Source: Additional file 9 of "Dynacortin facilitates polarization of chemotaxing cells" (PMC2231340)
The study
The authors deplete dynacortin in Dictyostelium discoideum with a hairpin plasmid (dynhp), starve and cAMP-pulse the cells, place them near a micropipette (needle) releasing 1 µM cAMP, and measure cell shape and movement.

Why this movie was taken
It is the dynacortin-depleted example (Ax2:dynhp) for the computed skeleton analysis; a control cell is in a separate file. Single panel, differential interference contrast (grey), 40x objective, no fluorescence. The needle is at the bottom of the field. Overlays on the analysed cell: white, cell outline; green, skeleton of the shape in the current frame; red tips, extending protrusions; blue tips, retracting ones. Tips are computed from the difference between the current and next frame, so a new red tip may look detached from the green skeleton at first. Frames every 5 s, 81 frames (about 6.5 min if none are skipped). No clock or scale bar; the methods imply about 0.31 µm per pixel, if the video was not resized.

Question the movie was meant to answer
How many protrusions does the cell extend and retract over time, and in which directions relative to the needle?

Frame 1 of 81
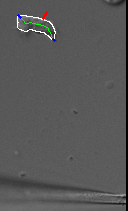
This is a starved Dictyostelium amoeba sensing cAMP leaking from the micropipette. In such cells, cAMP binding to cAR1 receptors is known to activate G proteins and Ras, promoting Arp2/3-driven actin assembly in pseudopods, while myosin II contracts the rear and flanks. Cross-linkers, including dynacortin, tie cortical actin into a network that sets how readily the edge deforms. Dynacortin has been depleted here, so the experiment asks whether a cell with an altered cortex still limits where protrusions form and which ones survive. DIC shows only shape and relief, so actin and signalling must be inferred.

The cell is already elongated, as expected after starvation and cAMP pulsing. The needle crosses the far side of the field and tapers out beyond its edge, on the side of the cell's tapered end. Its tip, the likely cAMP source, is therefore out of view, probably obliquely ahead of that end, so the cell is only roughly aimed. The analysis marks both ends as retracting over the next 5 s, including the tapered one, and the only extension leaves the flank facing away from the needle. Probably the cell is reorienting, or the gradient is shallow at this distance; a small lateral bulge could also be marked as a tip. One frame cannot separate these possibilities, or attribute the imperfect aim to dynacortin loss.

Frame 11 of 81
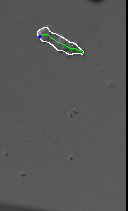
The amoeba has settled on one dominant front: the tapered end marked as retracting at the start has become the leading edge, and the cell has travelled about 60% of a body length in 50 s. The front advances in bursts, pausing around frames 4–7 and then extending obliquely, more sideways than toward the bottom of the field. That sideways direction is the side on which the needle tapers out of the field, so the heading may be partly up-gradient. The flank protrusion shrinks from frame 3 but is not lost at once: a small knob remains, outside the outline at frame 4 and traced again at frames 6–7, before the flank smooths by frame 9. The rear briefly forks, then resolves into a single retracting end as the body straightens.

Probably actin assembly concentrates at the front while myosin II contraction draws in the rear and lateral tips; so despite dynacortin depletion, this cell can suppress competing protrusions, though it takes about 30 s. The needle moves away while debris stays put, so the changing gradient may also have influenced the turn.

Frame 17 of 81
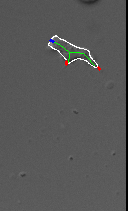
The amoeba splits its front and then picks one of the two pseudopods, a choice that takes about 30 s. Near frame 12 it pushes a side pseudopod out just behind the tip, aimed more directly at the needle side, growing by roughly a fifth of a body length in 5 s while the original tip draws back. The balance then reverses: the original tip re-extends, the side branch shortens between frames 14 and 15, and the winner turns toward the needle side and lengthens steadily to frame 17. The rear retracts intermittently, so the cell keeps advancing.

In shallow cAMP gradients, wild-type Dictyostelium occasionally extends two pseudopods at once and tends to keep the better-aimed one (PMC2729408). The needle is out of view from frame 12, so the gradient may be weak while this choice is made. The alternation suggests that the branches compete, perhaps for actin regulators or through cortical tension. The losing branch remains as a stub almost fixed in place, possibly adhered, and is marked as extending slightly again, so the suppression I described earlier is incomplete. Without the control cell, this cannot be assigned to dynacortin loss.

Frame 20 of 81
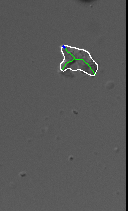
The amoeba reverses its earlier choice and converts from a long, single-fronted cell into a short, broad one with its edge advancing on the needle side. The stub revives first, pushing out between frames 18 and 19 as a distinct pseudopod angled toward the needle side and rearward, while the old front pauses and widens. Between frames 19 and 20 the front turns further needleward and the hollow between the two protrusions fills within about 5 s. The rear draws in throughout, so the body shortens.

Probably actin assembly has spread along the needle-facing flank while myosin II contraction of the rear helps push cytoplasm forward; a weakened cortex could ease this, but one cell cannot show it. A faint shadow beyond the outline may be a thin lamella the tracing missed, and the filled hollow adds no skeleton tip, so tip counts understate this broad advance. My earlier "winner" was premature: the stub was dormant, not lost.

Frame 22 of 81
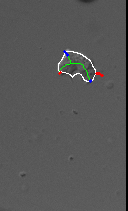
The amoeba keeps a broad needle-facing edge for only one frame before focusing growth into a narrower pseudopod. By frame 21 the outline has moved out over the faint shadow beside the old stub, supporting the earlier idea of a thin lamella the tracing had missed. Over the next 5 s, the old front pushes needleward while the edge beside it stays almost still, so a notch opens by uneven growth rather than by local retraction. The rear shortens throughout, leaving a crescent-shaped cell.

Probably actin assembly is patchy along this side, with rear contraction supplying cytoplasm to whichever patch is growing. The new pseudopod may be brief: its tip is already marked for retraction over the next 5 s, while extensions are marked at the neighbouring flank, more sideways than needleward, and, slightly, at the old stub. So the needle side is favoured, but no stable front has been chosen; whether reduced cross-linking contributes remains untested here.

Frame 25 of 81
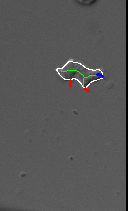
The amoeba stretches sideways, then shifts growth back to the flank facing the needle's shaft. The burst marked at frame 22 pushes a sideways pseudopod out by about a fifth of a body length in 5 s, toward the side where the needle tapered out of the field, so it need not be badly aimed. It then stalls through frame 25, where its tip is marked for retraction. The older needle-facing pseudopod, which I called possibly brief, shrinks only to a bulge, and from frame 24 to 25 a pointed pseudopod grows from it.

The rear, by contrast, draws in steadily, and the flank facing away from the needle flattens, then hollows. Probably myosin II contraction continues there while actin assembly switches between sites at the front. The stub side also advances needleward, filling a shadow outside the frame 23 outline, again consistent with a missed lamella. From frame 24 the blunted rear has no skeleton branch, so its continuing retraction goes uncounted. The needle, out of view since frame 12, only begins to shade the field edge again at frame 25, so this switching took place under an uncertain, possibly weak gradient. Two needleward extensions are now marked, but whether weaker cross-linking promotes this switching remains unknown.

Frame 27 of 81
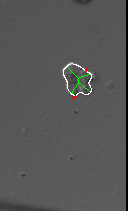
The amoeba turns its body toward the needle, from an elongated shape lying across that direction to a compact one with two broad pseudopods leading. Both extensions forecast at frame 25 happen: the stub-side pseudopod gains about a sixth of the earlier body length in each 5 s step, while the pointed one advances less and blunts. The hollow between them moves needleward too, so this whole edge advances rather than two isolated spikes.

The sideways pseudopod draws in throughout, and the pointed end opposite it withdraws mainly between frames 26 and 27. Probably actin assembly now concentrates on the needle side while myosin II-driven cortical tension pulls in both ends, redistributing cytoplasm forward. The opposite end lacks a skeleton branch in frame 26, so that withdrawal goes uncounted.

A shadow, probably the needle, enlarges from the field's bottom edge, so a steeper cAMP gradient could be aiding alignment. The next extension is marked mainly on the stub side, with only a tiny one on the far flank.

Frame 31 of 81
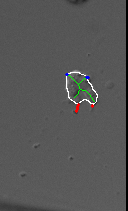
The amoeba now crawls persistently toward the needle on two pseudopods, and neither suppresses the other. The pointed one lengthens overall by roughly a quarter of a body length in 20 s; the stub-side one reaches out by frame 29, appears shorter at 30, then broadens at 31 as the hollow between them fills again. The rear draws in at a similar overall rate and the sideways pseudopod merges into the flank, so the whole body moves rather than just stretching.

Probably myosin II contraction behind is now matched to actin assembly ahead. The needle shadow recedes at frames 29–30 and returns at 31 while the rear and the pointed front keep advancing, so this alignment does not depend on a steadily approaching needle.

The large extensions and retraction marked on the stub side need caution: they end at a stationary particle already present, so the tracing may have joined it to the cell, although a thin process cannot be excluded. Faint shadow beyond that pseudopod at frame 30 suggests untraced lamella, so its apparent shortening may be exaggerated. Dynacortin loss evidently does not prevent coordinated advance in this cell.

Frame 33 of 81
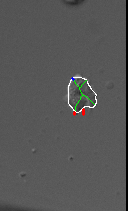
The amoeba advances in sequence, pushing its front out before pulling in its rear. Over the first 5 s the stub-side pseudopod sends a narrow process needleward while the far end barely moves, so the cell lengthens. Over the next 5 s that process thickens into a broad lobe, about a fifth of the earlier body length ahead of its start, and the rear draws in. Probably actin assembly leads and myosin II contraction follows, supplying cytoplasm to the widening lobe.

The pointed pseudopod advances less and blunts, so growth now favours its neighbour, though neither is withdrawn and the hollow between them moves needleward too. The process first reached the stationary particle I suspected of being joined to the outline; because cell body now fills that place, real extension there looks more likely than I allowed.

One rear corner loses and regains its skeleton branch, so its marked retraction is partly a branching effect. The next extensions are marked at the leading lobe and in the adjoining hollow, predicting a broader front.

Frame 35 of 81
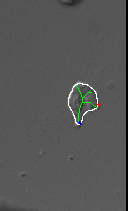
The amoeba briefly broadens its front as predicted, then concentrates growth into one narrow pseudopod aimed at the needle. In the first 5 s the leading lobe moves modestly, its end flattens, and the adjoining hollow partly fills. In the next 5 s a finger extends from that lobe by about a quarter of the frame 33 body length. The rear, nearly still at first, draws in by roughly half as much, so the cell advances and lengthens.

Probably actin assembly has narrowed to the leading lobe while myosin II contraction behind pushes cytoplasm into it; a pressure-driven bleb is possible, but 5 s sampling cannot distinguish it. The pointed pseudopod gains almost no needleward ground yet is not withdrawn, and the hollow deepens because the finger outpaces its edge. The new skeleton branch toward the flank stops inside the rounded body, so it need not mean a protrusion.

Slight retraction is marked next at the finger's tip and slight extension at its neighbour, so this dominance may be brief.

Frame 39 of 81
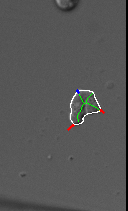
The amoeba stops gaining needleward ground for about 20 s and consolidates, drawing in its rear while reshaping its front. The finger shortens slightly through frame 37, then regains that ground by frame 39, ending blunter and wider. Its brief dominance fits the earlier forecast, although faint shadow beyond its tip suggests an untraced lamella, so the shortening may be exaggerated. The rear retracts in every step, by about a sixth of the frame 35 body length in total, so the cell becomes shorter and more angular.

Between frames 37 and 38 the neighbouring pseudopod sharpens sideways, then stalls. Probably actin assembly has slowed or spread across the finger's end while myosin II contraction continues behind, so retraction and protrusion are temporarily uncoupled. The two fronts still coexist, with the hollow between them deepening.

The needle shadow grows again, so cAMP exposure may be rising. The largest next extension is marked at the finger's outer corner, so the pause looks about to end, obliquely needleward.

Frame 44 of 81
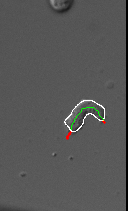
The amoeba ends its pause with an oblique burst, then empties its rear into two arms and becomes a bent tube with a front at each end. As forecast, the finger gains about a fifth of the frame 39 body length by frame 40. It then slows, and its tip slips back slightly after frame 42. The pointed pseudopod rounds up by frame 41 and turns needleward by frame 43.

The rear advances throughout and loses its corners, while the hollow stays nearly fixed, so the bridge between the arms thins. Probably rear myosin II contraction redistributes cytoplasm while actin assembly sustains two competing fronts; weak cross-linking could ease this bending, but that is untested here.

A faint shadow beside the finger at frame 42 lies within the outline at 43, again suggesting an untraced lamella. This sideways growth gains no skeleton tip, and from frame 42 neither does the retracting rear. The needle shadow shrinks overall, so the gradient may be changing too. The finger is now marked for the larger extension.

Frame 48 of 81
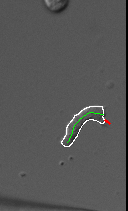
The amoeba starts to resolve its two-front deadlock: the finger leads, and the opposite arm begins to look like part of the rear. As forecast, the finger grows quickly through frame 46, stalls for one step, then advances again, gaining about 30% of the frame 44 body length in all while narrowing. The rear and the hollow move needleward together, so the bridge keeps its thickness rather than thinning further, and the cell straightens.

The other arm also advances until frame 46, but then stops and slips back slightly, becoming short and blunt. Probably actin assembly now favours the finger while myosin II contraction draws in the rear, pausing together with the front between frames 46 and 47. The needle shadow spreads back into view only from frame 46, after the finger's largest step, and the front stalls as it does so. A nearer needle therefore cannot have started this bias, though it could help maintain it.

The losing arm may not be finished. It carries the only next extension, and faint shadow beyond its tip suggests untraced lamella, although its skeleton tip has just jumped to the flank, so part of that mark could be rebranching.

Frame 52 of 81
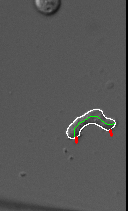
The amoeba overturns the finger's lead: over about 20 s the finger draws back while the opposite arm revives, so my earlier reading of that arm as becoming rear was premature. The arm extends more sideways than straight at the needle's shaft, with its largest jump in the first step and further growth by frame 52. That is the side on which the needle tapers out of the field, so the revived arm may be the better aimed of the two. The first jump may be exaggerated, because the new outline takes in shadow seen beyond the tip at frame 48. The finger widens and shortens, losing roughly a seventh of the frame 48 body length.

The rear and hollow creep needleward together and total length barely changes. Probably cortical tension drives cytoplasm from the finger into the arm as actin assembly shifts there. The needle shadow shows no clear net growth, so the switch need not reflect a stronger stimulus.

The finger's oblique end at frame 51 gives way to a rounded one, so its marked retraction partly reflects a transient corner. Needleward extensions are now marked at both ends, so the competition continues; weaker cross-linking remains an untested cause.

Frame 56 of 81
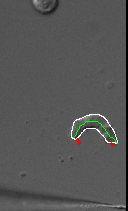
The amoeba turns its revived arm from sideways to needleward and becomes a horseshoe with two fronts facing the needle. The arm gains about a quarter of the cell's span in that direction, mostly in two bursts through frame 54. It then pauses and advances again by frame 56. New growth comes from the arm's needle-facing side while its old sideways tip merges into the flank, so probably actin assembly moves around the tip instead of the existing point bending.

The finger extends, draws back for two steps, then re-extends, ending almost level with where it began. Its sharp corner at frame 55 leaves faint shadow outside the outline, so part of that retraction and regrowth is probably missed lamella. The rear advances steadily, consistent with myosin II contraction.

The needle moves irregularly nearer, bringing its narrowing end back into view. It still runs out of the field on the arm's side, so its tip remains hidden, probably nearer the arm than the finger, and a higher local cAMP level could favour this arm. Extensions marked at both ends mean neither front has won.

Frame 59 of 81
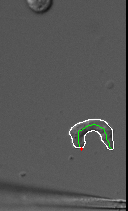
The amoeba deepens its horseshoe by feeding both fronts in turn, so the deadlock persists. As forecast, both extend needleward over 15 s, the finger by nearly a fifth of the cell's width and the arm by slightly less. The finger leads through frame 58, turning inward as it grows, then mostly thickens while the arm makes its largest advance. Probably actin assembly alternates between the tips. The rear advances while the hollow holds still until frame 58, thinning the bridge by about a fifth, consistent with myosin II contraction moving cytoplasm into both fronts.

The tips also converge. The arm's outer flank draws in, tilting it away from the side where the needle runs out of view, so cortical tension may be shaping it as well as the gradient. That weakens my suggestion that the nearer needle would favour the arm.

The finger's outer shoulder bulges sideways at frame 57 and persists without a skeleton branch, so this growth goes uncounted. Only the finger is marked to extend next, slightly.

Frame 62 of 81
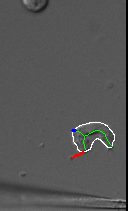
The amoeba breaks the turn-taking between its two fronts: the finger keeps growing while the arm slips back. As forecast, the finger first extends slightly, then broadens along its inner side, while its outer shoulder draws in throughout. The rear and the hollow creep needleward together, so the bridge between the fronts keeps its thickness. Probably actin assembly has spread along the finger's inner side while cortical tension draws cytoplasm out of the shoulder and the arm. The needle barely changes, so this shift needs no new stimulus.

At frame 62 the outline jumps across the hollow by about a seventh of the cell's width, as if membrane had spread there. The newly enclosed strip nearest the arm looks like bare substrate, however, and the cell's dark relief edge still lies close to the old hollow. The tracing has therefore probably bridged the gap, and this is not good evidence of a lamella.

The branch now marked as retracting is the existing outer shoulder, and the marked extension ends at a stationary particle, so joined tracing may again exaggerate it.

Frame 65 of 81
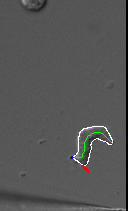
The amoeba commits growth to the finger, which extends needleward by about a third of the frame 62 cell width, half of that in the first 5 s. The finger narrows as its outer shoulder draws in, while the arm slips back and then stalls, so the cell becomes a hooked tube with the finger leading.

From frame 63 the outline follows the cell's relief edge around the hollow again, and the bridge is about as thick as it was before frame 62, which supports the view that the gap was bridged only by the tracing. Thereafter rear and hollow advance together. Probably actin assembly concentrates at the finger while myosin II contraction of the rear and flanks pushes cytoplasm into it. The needle recedes during the initial burst, so a nearer source cannot explain it.

The outline's side corner reaches the stationary particle, so its flickering tip marks may be joined tracing, or a thin adhering process. The next main extension veers toward the arm's side; the arm has revived before, so its loss is unproven.

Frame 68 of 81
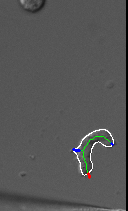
The amoeba keeps its finger as the leading front, and its rear follows late. As forecast, the finger pushes needleward by about a sixth of the frame 65 cell width in the first 5 s, then slows; by frame 67 its narrow tip has become a blunt lobe, wider toward the arm's side. The rear barely moves during that burst, then draws in mostly between frames 67 and 68, when the outer flank behind the finger also pulls inward. Probably actin assembly leads and myosin II contraction catches up.

The arm reaches sideways at frame 67 but partly withdraws and rounds, so it does not revive as a rival. The needle recedes at frame 67 and returns without a renewed burst.

The flank corner jumps rearward by a fifth of the cell width at frame 68, leaving a faint shadow at its old place. A fixed particle cannot explain both positions, so the new tip may be a separate short process or retraction fiber. It is already marked for retraction, while the finger alone is marked to extend.

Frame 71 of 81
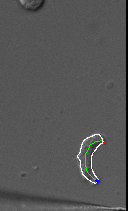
The amoeba turns from a hooked shape into a simple crescent, as the finger keeps the lead and the arm is absorbed. The arm withdraws in every step, fastest after frame 69, losing about a fifth of the cell's length overall, and the curved rear follows the finger needleward. Probably cortical tension and myosin II contraction feed this cytoplasm forward.

The finger extends slightly to frame 69, pauses, then by frame 71 pushes obliquely toward the arm's side by about a fifth of the cell's length. This growth leaves from one corner of the blunt tip, so actin assembly probably shifted there. The needle moves abruptly closer at frame 69 and back by frame 70; a brief cAMP rise could have prompted the turn, but earlier needle shifts had no consistent effect.

The flank process mostly withdraws within 5 s as marked, leaving a small bump that adds no branch. Slight finger retraction and slight arm extension come next, so the arm may not be finished.

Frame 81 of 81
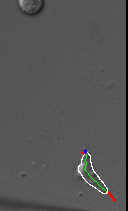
The amoeba ends the movie with one dominant front: the old arm becomes its rear, and a new pseudopod takes over from the finger. The arm hooks slightly to frame 73, as forecast, then withdraws mostly by frame 76. The finger's end gains almost no needleward ground until frame 79, only blunting and reshaping. Over frames 72–76 the traced footprint shrinks by more than a third while blurred shadow spreads beyond the front, so the cell probably thickens or lifts there; untraced lamella could add to the loss. A side corner then sharpens and bursts obliquely by about 40% of the cell's length in 10 s, toward the needle and the side where it tapers out of the field, while the rear tapers and draws in. The finger's outer tip becomes flank; a drifting particle touches it at frame 78, so its marked retraction may be exaggerated.

Relief is strong behind the new front, so possibly myosin II contraction gathered cytoplasm there before actin assembly shifted to that corner. The needle leaves view by frame 73 and returns by frame 78, before the burst, so restored cAMP could have triggered it. This cell repeatedly switches fronts yet can still polarise; only comparison with controls could tie that switching to dynacortin loss.

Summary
Starved Dictyostelium amoebae sense cAMP through cAR1, which is known to drive actin assembly in pseudopods while myosin II draws in the rear. Dynacortin, depleted here, is a cortical cross-linker with a strong effect on cell viscoelasticity (PMC3343096). DIC shows only the resulting shape changes.

The cell began only roughly aimed. It travelled with one main front by 50 s, split and re-chose fronts until about 120 s while the needle was out of view, and turned needleward by 130 s as the needle returned. It advanced on two pseudopods until 170 s, then paused for 20 s. From 195 to 300 s two fronts, finger and arm, alternated, bending the cell into a horseshoe (290 s). The finger led from 305 s, the arm was absorbed, the traced footprint shrank by more than a third (355–375 s), and between 390 and 400 s a new corner pseudopod took over. The cell moved about 3.5 starting body lengths in 400 s, toward the needle and the side where it tapers out of the field. It advanced at roughly 10 µm/min until 170 s and mostly 4–7 µm/min afterwards, if the video was not resized. The needle itself moved repeatedly, so the stimulus was not constant.

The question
Partly answered. The overlay marks about 83 extensions and 78 retractions over 81 frames, roughly one of each per frame, but these are steps, not separate pseudopods. Usually one or two large pseudopods were present. I count at least five over the movie, several retracting and regrowing. The needle's tip never entered the field; it lay beyond one edge, so sideways growth toward that edge may have been up-gradient. Of the 83 extensions, 39 pointed straight to the needle side, 30 sideways toward the edge where the needle runs out, and only 14 to the other side or away. Retractions were mainly at the rear and losing fronts.

Exact counts are unreliable. Broad advances and blunt rears lacked skeleton tips (20, 24, 42), thin lamella was probably untraced, particles may have joined the outline, and the tracing probably bridged the hollow at frame 62. The control cell in the companion file (131 frames) was longer and straighter, with about 0.7 extension and 0.6 retraction marks per frame and 84 of 92 extensions on its needle-facing side. Its skeleton branched in about 3 frames, against about 35 of 81 here. That fits poorer focusing of protrusions without dynacortin, but it compares one cell with one cell.

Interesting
1. Stalled pseudopods revived: the stub regrew at frames 18–19 and the arm at 49–56. They may retain adhesions or signalling components. The revival is clear; its cause is a guess. Imaging Ras or PI3K activity and F-actin reporters, alongside adhesion imaging, in control and dynhp cells would test this.

2. Front and rear often moved in turn: front first, rear later (32–33, 66–68), or rear alone (36–39). Myosin II contraction might follow protrusion through tension or pressure. I am moderately sure of the timing, given 5 s sampling and tracing errors. Faster imaging of labelled myosin II and actin, with myosin II-null cells, would test the order.

3. A rounded neighbour at the field edge moved far sideways but little needleward, slowing late (frames 1, 25, 39, 59, 81). It may be drifting, loosely attached or unresponsive. Its displacement is clear; its cause is not. Flow could also distort the cAMP gradient. Tracer beads, a fluorescent dye in the needle and adhesion imaging would distinguish these.

